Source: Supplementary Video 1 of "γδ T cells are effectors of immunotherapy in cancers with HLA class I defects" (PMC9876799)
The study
The authors isolate γδ T cells from mismatch repair-deficient (MMR-d) human colon cancers, expand them, and test how they respond to cancer cell lines and tumour organoids with or without surface HLA class I.

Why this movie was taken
It is part of the co-culture assays on an IncuCyte live-cell imager. One field is shown, phase contrast overlaid with red and green fluorescence. Targets are HCT-15 colorectal cancer cells (MMR-d, B2M-deficient, HLA-class-I-negative) with a red nuclear protein (NucLight Red, mKate2; may look orange in the overlay). Green is a caspase-3/7 reagent in the medium, reporting apoptosis; red plus green overlap looks yellow. The γδ T cells (Vδ1+, from an MMR-d colon cancer) carry no red label and are added at 6 h on the printed clock, about 4 per cancer cell by the methods. The clock runs from 0 to 18 h; the methods give one image per hour. Scale bar 400 µm; field 1.75 x 1.29 mm.

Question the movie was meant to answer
Does adding these γδ T cells change the survival of the cancer cells, and if so, when and where in the field?

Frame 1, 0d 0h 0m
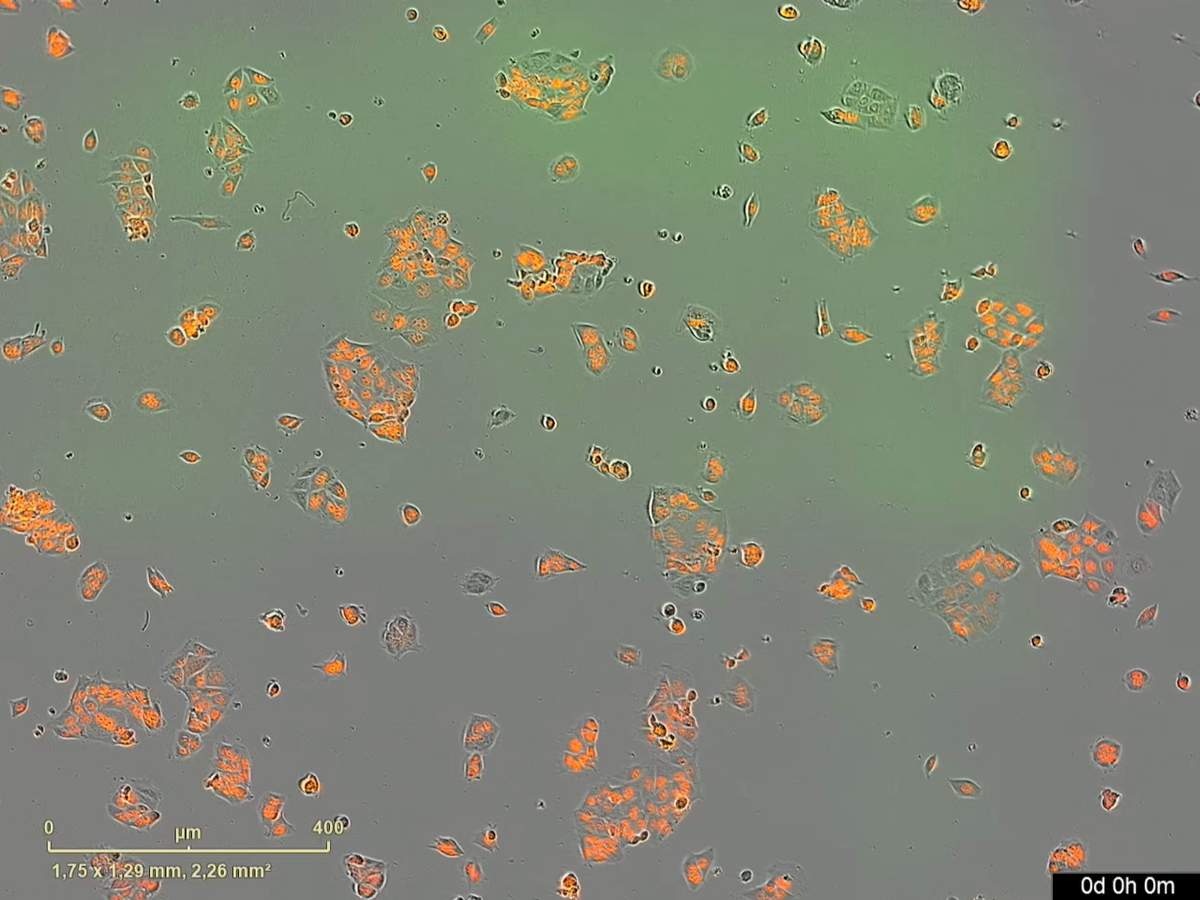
HCT-15 colorectal cancer cells are growing here alone, as epithelial islands held together by cell-cell contacts, with single cells between them. They lack B2M, so HLA class I cannot reach their surface and conventional CD8 αβ T cells have no peptide-HLA complex to recognise. γδ T cells do not need that complex. In other systems they detect stressed or transformed cells through their TCR and NK-type receptors such as NKG2D, then kill with perforin and granzymes or through death receptors. Either route can activate caspase-3/7, which the reagent in the medium would report inside the dying target.

At the start the culture looks largely healthy. Most cells are spread and attached, many with pointed protrusions at the island edges, and their nuclei carry NucLight Red, though some are dim, probably from uneven expression. I see no clear caspase-3/7-positive cells; the diffuse haze over the upper field follows no cell outlines, so it is background rather than apoptosis. Scattered round, refractile cells could be mitotic, loosely attached or dying, and one frame cannot separate these.

The γδ T cells arrive only at 6 h, so the hours before then give this field its own baseline for growth and spontaneous death.

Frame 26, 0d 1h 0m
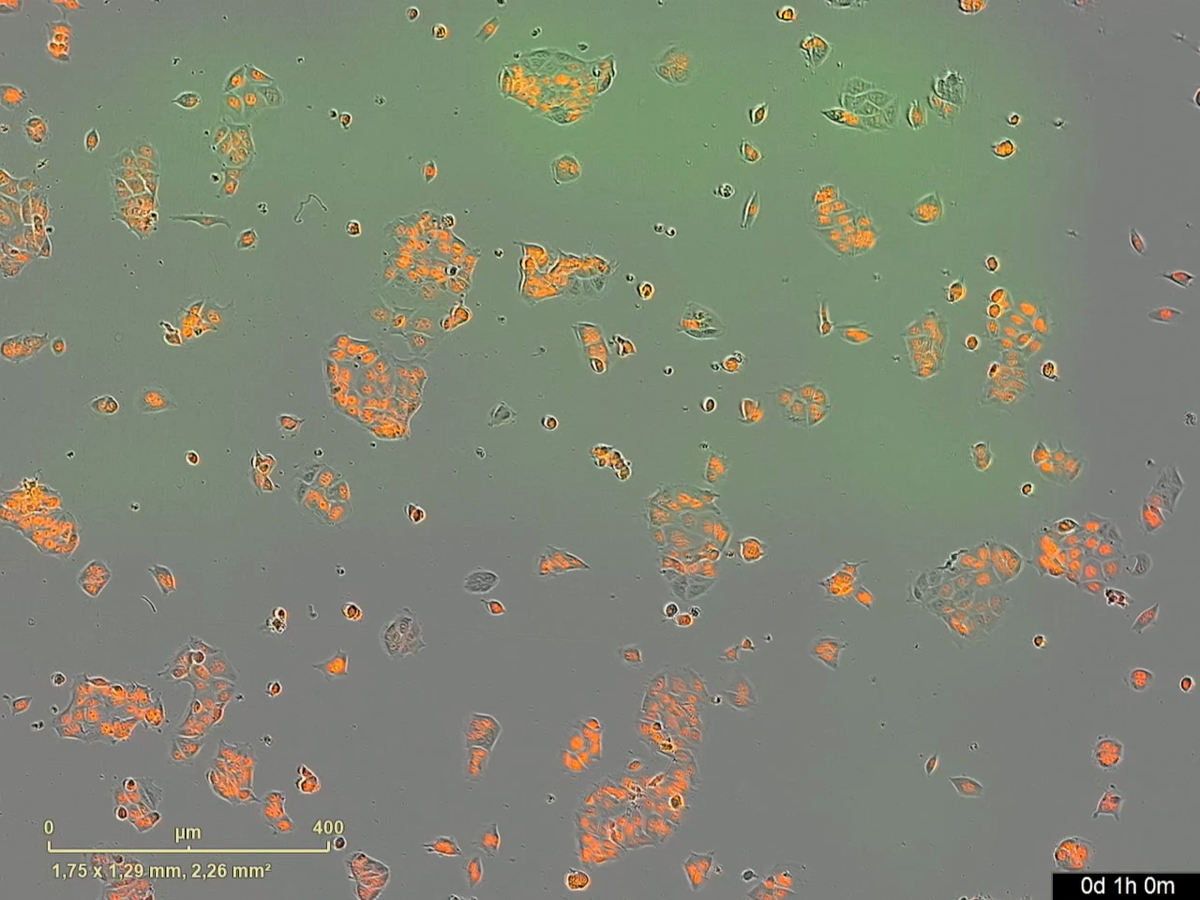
The HCT-15 cells, still without γδ T cells, spend this hour remodelling: cells spread, round up and shift against their neighbours while nearly all stay in place. In the large island left of centre, the compacted cells along the lower edge have flattened and the outline is smoother, which fits actin-driven spreading with cell-cell contacts intact.

Rounding goes both ways. A cell in the curved lower-left island has become round and refractile, while a round cell on the lower edge of the neighbouring island is no longer distinct and has probably flattened back. Near the scale bar, a single round cell now looks like two joined bodies. That suggests division, since mitotic cells round up and then re-spread, but blebbing is possible at one image per hour.

NucLight Red persists across the islands, and I see no distinct caspase-3/7-positive cells. Spontaneous apoptosis therefore looks low so far, and rounding alone should not be counted as death later.

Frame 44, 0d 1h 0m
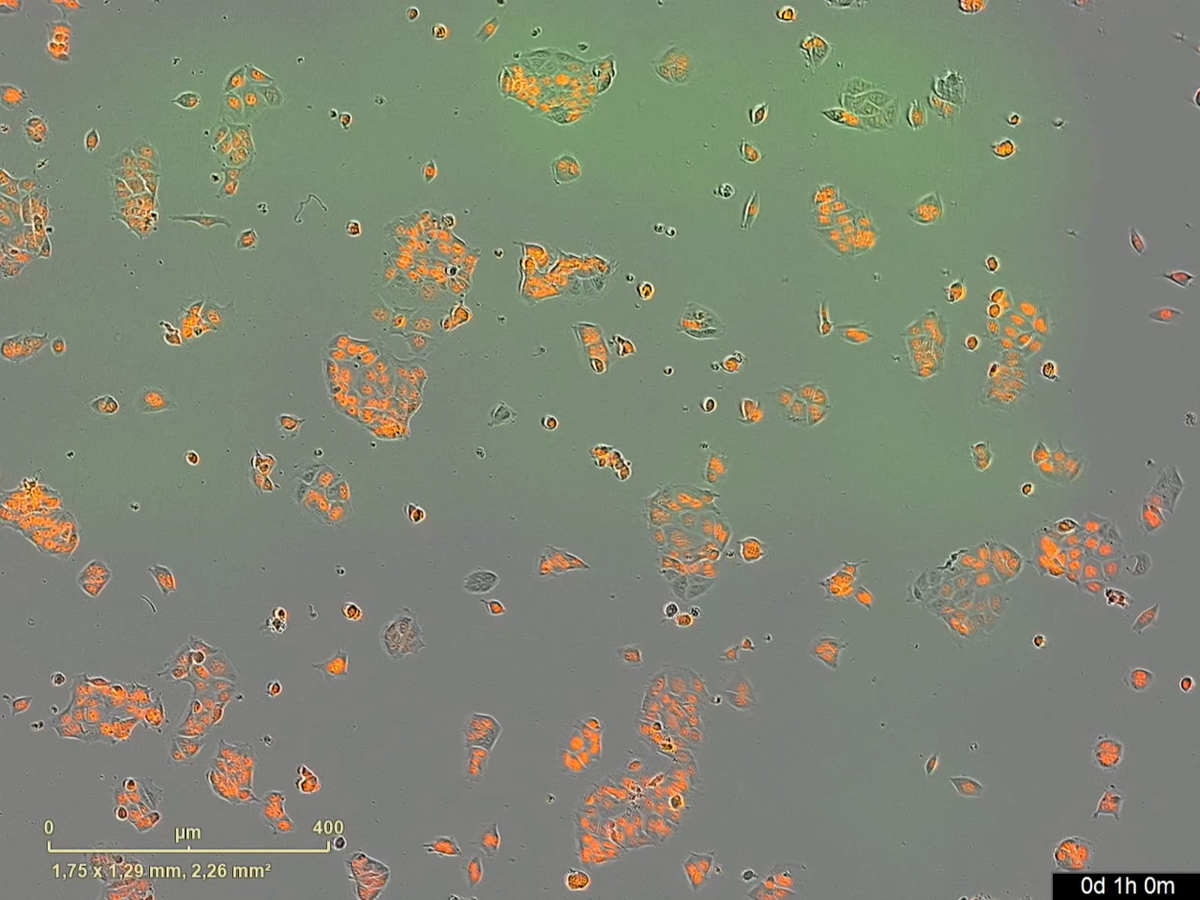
The HCT-15 cells show no new behaviour here. The clock still reads 1 h and every island, single cell and rounded cell keeps its shape and position, so this is the same hourly image held on screen and no biological time has passed. The stillness therefore says nothing about how motile, proliferative or stable the cells are, and the rounded cells, including the two joined bodies near the scale bar, still cannot be sorted into dividing and dying.

The state at 1 h stands as described: attached islands with NucLight Red nuclei, no distinct caspase-3/7-positive cells, and no γδ T cells yet. The next hourly image will be the first real test of whether the rounded cells re-spread, as cells leaving mitosis would, or shrink and activate caspase-3/7.

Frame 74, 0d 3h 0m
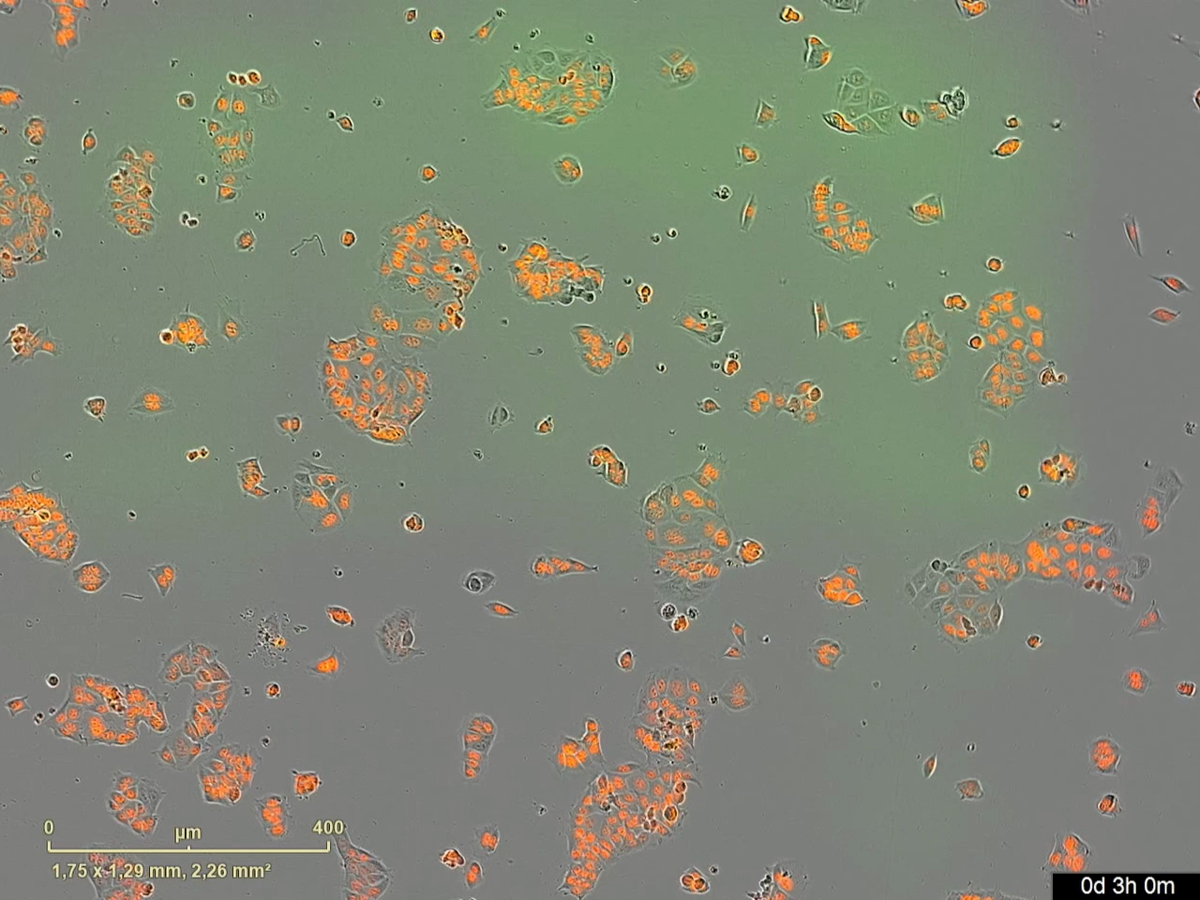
The HCT-15 cells keep remodelling, and without any γδ T cells a few are dividing and at least one has died. The joined pair near the scale bar rounded up further at 2 h and by 3 h has re-spread into an attached, angular cell or small group, which argues against death. The round cell in the curved lower-left island has also flattened back. Such reversal within an hour or two fits mitosis or brief loss of adhesion. A single round cell left of centre has become two touching bodies, probably daughters.

By contrast, an already blebbed cell above that curved island has broken into scattered fragments around a small NucLight Red remnant. That looks like apoptotic disintegration, though I see no clear caspase-3/7 signal there. Baseline death is therefore low but not zero.

On the right, two large islands have spread into contact, probably forming new cell-cell junctions. NucLight Red persists across the islands, so the population remains largely viable.

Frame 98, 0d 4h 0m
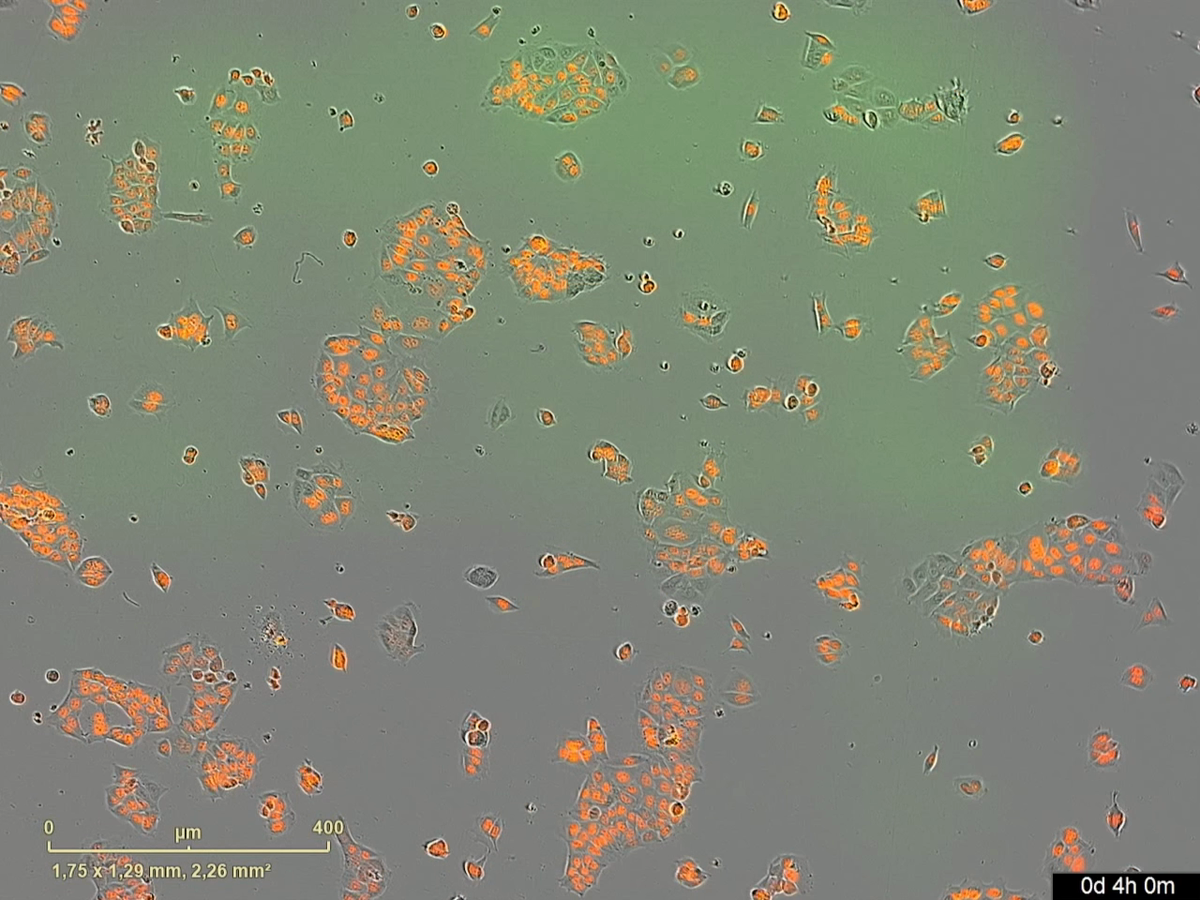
The HCT-15 cells are still turning over their shape and contacts without γδ T cells, and rounding keeps proving reversible. In the lower-left island, the dark rounded cells have gone from view, probably by flattening, and its arms have joined into a ring around a cell-free gap. Actin-driven spreading and new junctions could do this. The round cell beside the central island has also spread back against it.

New round cells have appeared together in the neighbouring curved island and in a small group to its right; they keep NucLight Red and could be mitotic or daughter cells. The supposed daughters left of centre have drawn together without spreading, so division is now less certain there.

Near the upper-left edge, a formerly attached spindle-shaped cell has become a dark, many-lobed body. It could be dying, but violent blebbing also occurs around division or loss of adhesion, and one image cannot tell these apart. The earlier fragments persist. Neither site shows a clear caspase-3/7 signal, so baseline death remains sparse while most cells stay attached.

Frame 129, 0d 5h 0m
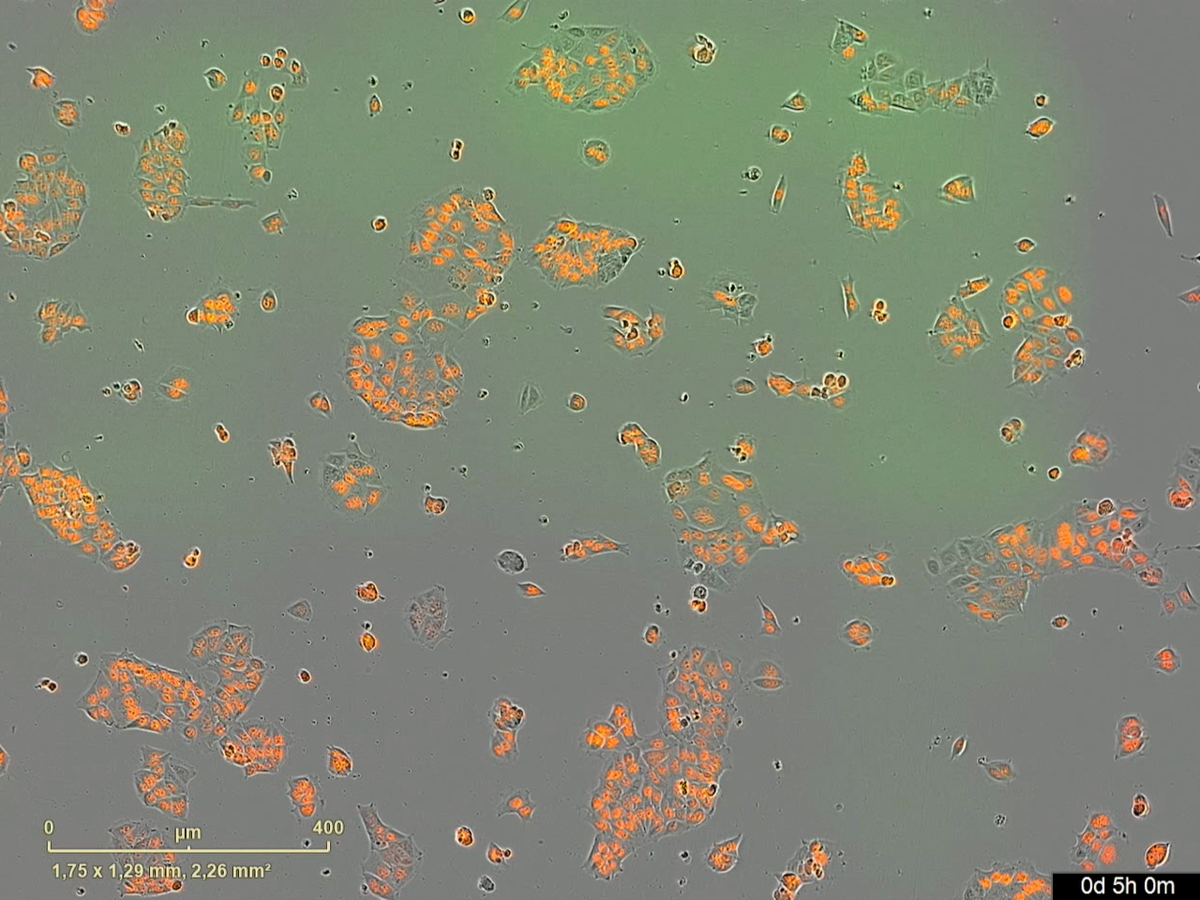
The HCT-15 cells end their last imaged hour before γδ T cell addition as a growing, largely attached culture: NucLight Red area has risen by about a quarter since 0 h, which fits proliferation and spreading. The row of round cells in the curved lower-left island has flattened back with the island intact, so those cells were not dying, and that island has knit more closely to its ring-shaped neighbour. Other cells have newly rounded: a spindle cell below the left-edge island is now a compact doublet, and a small group right of centre holds several round cells. Division is plausible but unproven. An upper-left group is an exception, with cells that have stayed round since 3 h while keeping NucLight Red. The whole field shifted together, so this displacement is not migration.

The dark, lobed cell near the upper-left edge has gathered itself into a compact, refractile body that keeps NucLight Red, so its blebbing was probably not death. The fragments of the cell that disintegrated earlier have mostly gone, leaving a small, flat, dim cell at that spot. One spontaneous death therefore remains probable. Loose debris can float away, so dead cells may be undercounted later. No distinct caspase-3/7-positive cells stand out, leaving a low-death baseline.

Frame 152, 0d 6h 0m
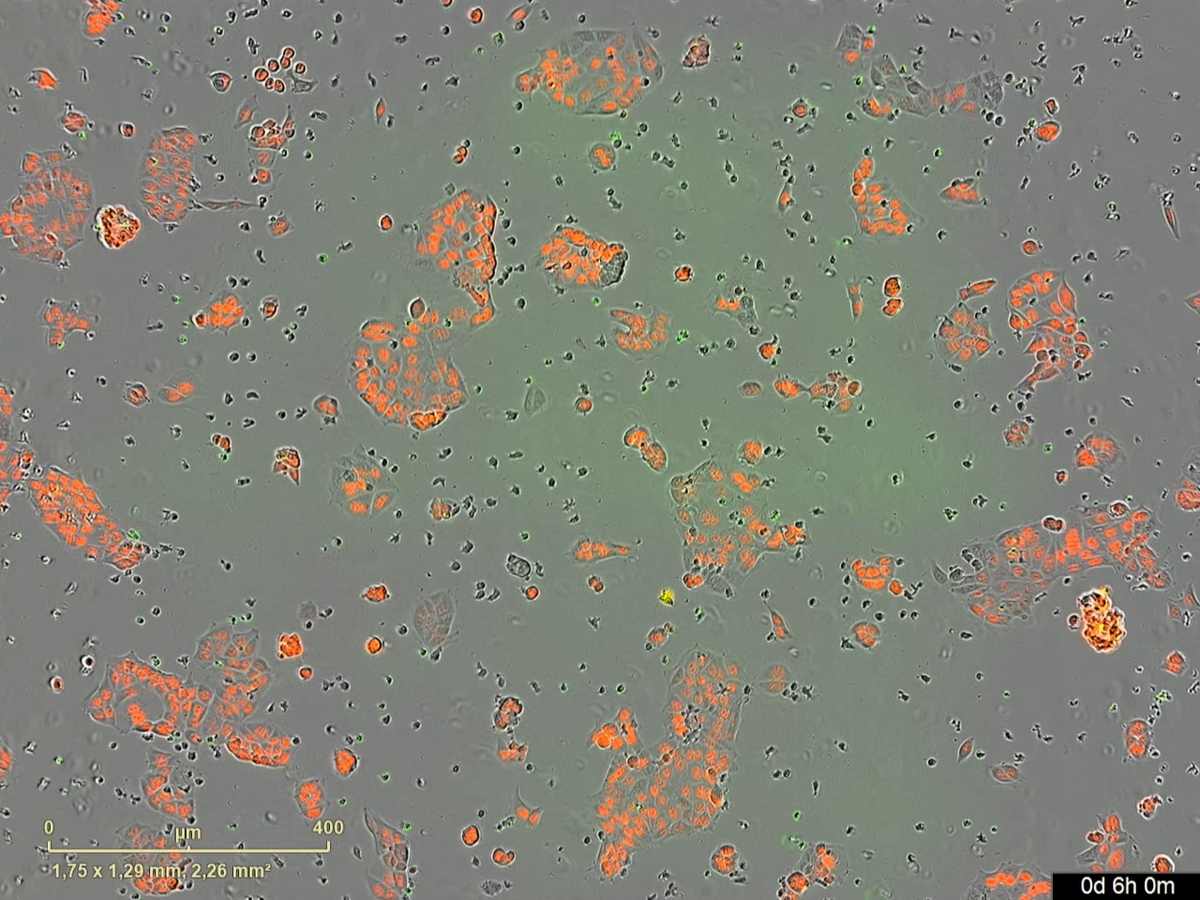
The γδ T cells have now reached the culture, but most have yet to engage a target. Hundreds of small, unlabelled cells lie scattered, many in cell-free gaps and some irregular or clustered; a minority touch single HCT-15 cells or island edges. Sparse caspase-3/7 signal sits mainly on these small bodies without NucLight Red, so it probably marks T cells dying after expansion and handling, and should not be counted as tumour killing.

Most HCT-15 islands remain attached with NucLight Red nuclei. One small body just below the central-right island carries both signals, the first clear sign of a caspase-positive cancer cell, though one case could be spontaneous. The upper central island has drawn in its right edge and its neighbour has compacted, which could reflect actomyosin contraction after the disturbance of addition or an early response to the T cells. Two large refractile clumps with NucLight Red, partly caspase-positive, appeared where no island stood, so they are probably detached aggregates carried in by fluid flow, not local kills.

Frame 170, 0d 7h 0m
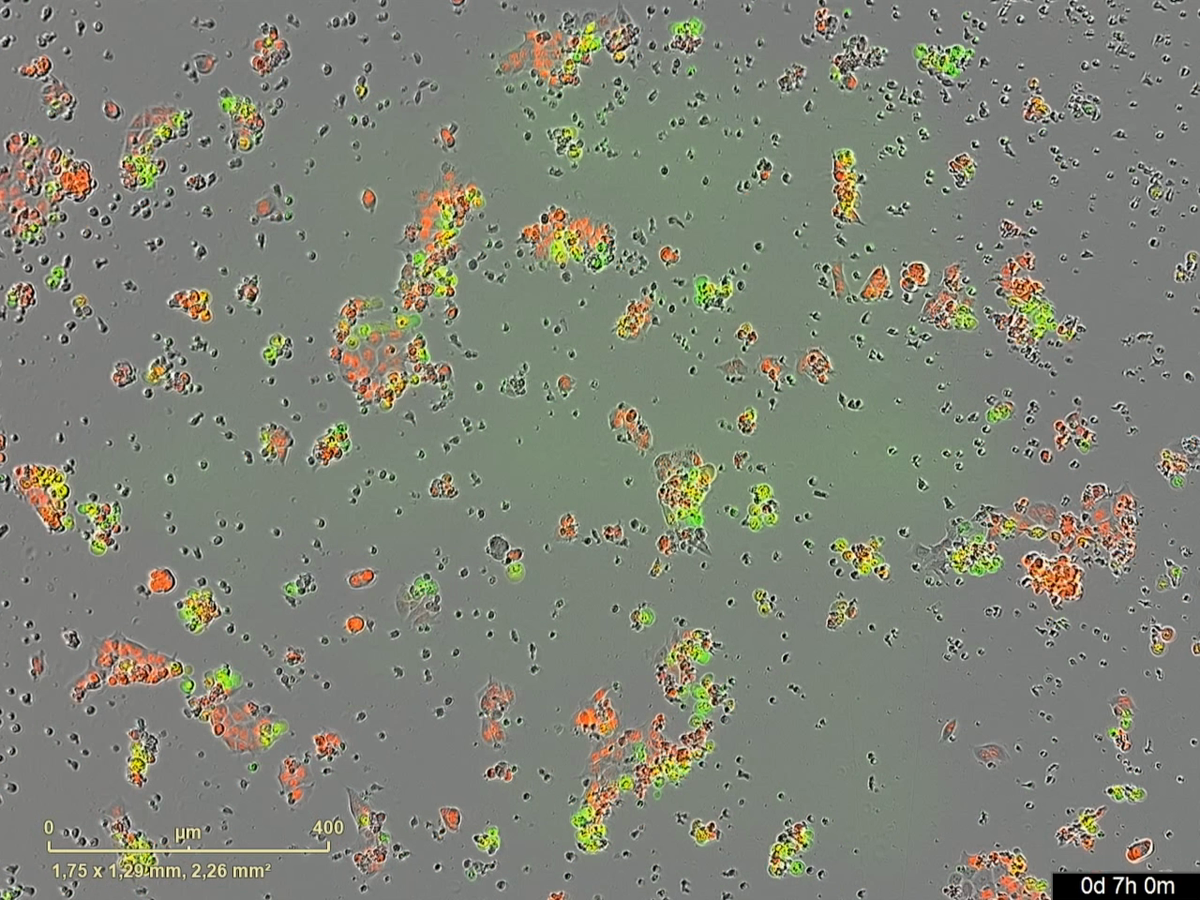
The γδ T cells have found the HCT-15 cells, and within one hour apoptosis has gone from rare to widespread. Small unlabelled cells now crowd island edges and isolated targets, where many cancer cells have rounded, blebbed and become caspase-3/7-positive, often with NucLight Red still present. Such speed fits perforin delivering granzyme B, which can cleave caspase-3 directly, though death receptors cannot be excluded.

Killing is uneven. The large island left of centre has a rounded, partly caspase-positive rim around flatter, caspase-negative cells, probably because T cells reach exposed edges first. Several isolated cancer cells also remain negative. Islands elsewhere have shrunk or split as dying cells lose adhesion. Some large caspase-positive cells lack clear NucLight Red where dim cancer cells stood before, so they are probably tumour cells rather than T cells.

Both refractile clumps have moved relative to nearby islands, supporting loose aggregates. With six quiet hours beforehand, the timing strongly implicates the T cells, although this field has no untreated parallel.

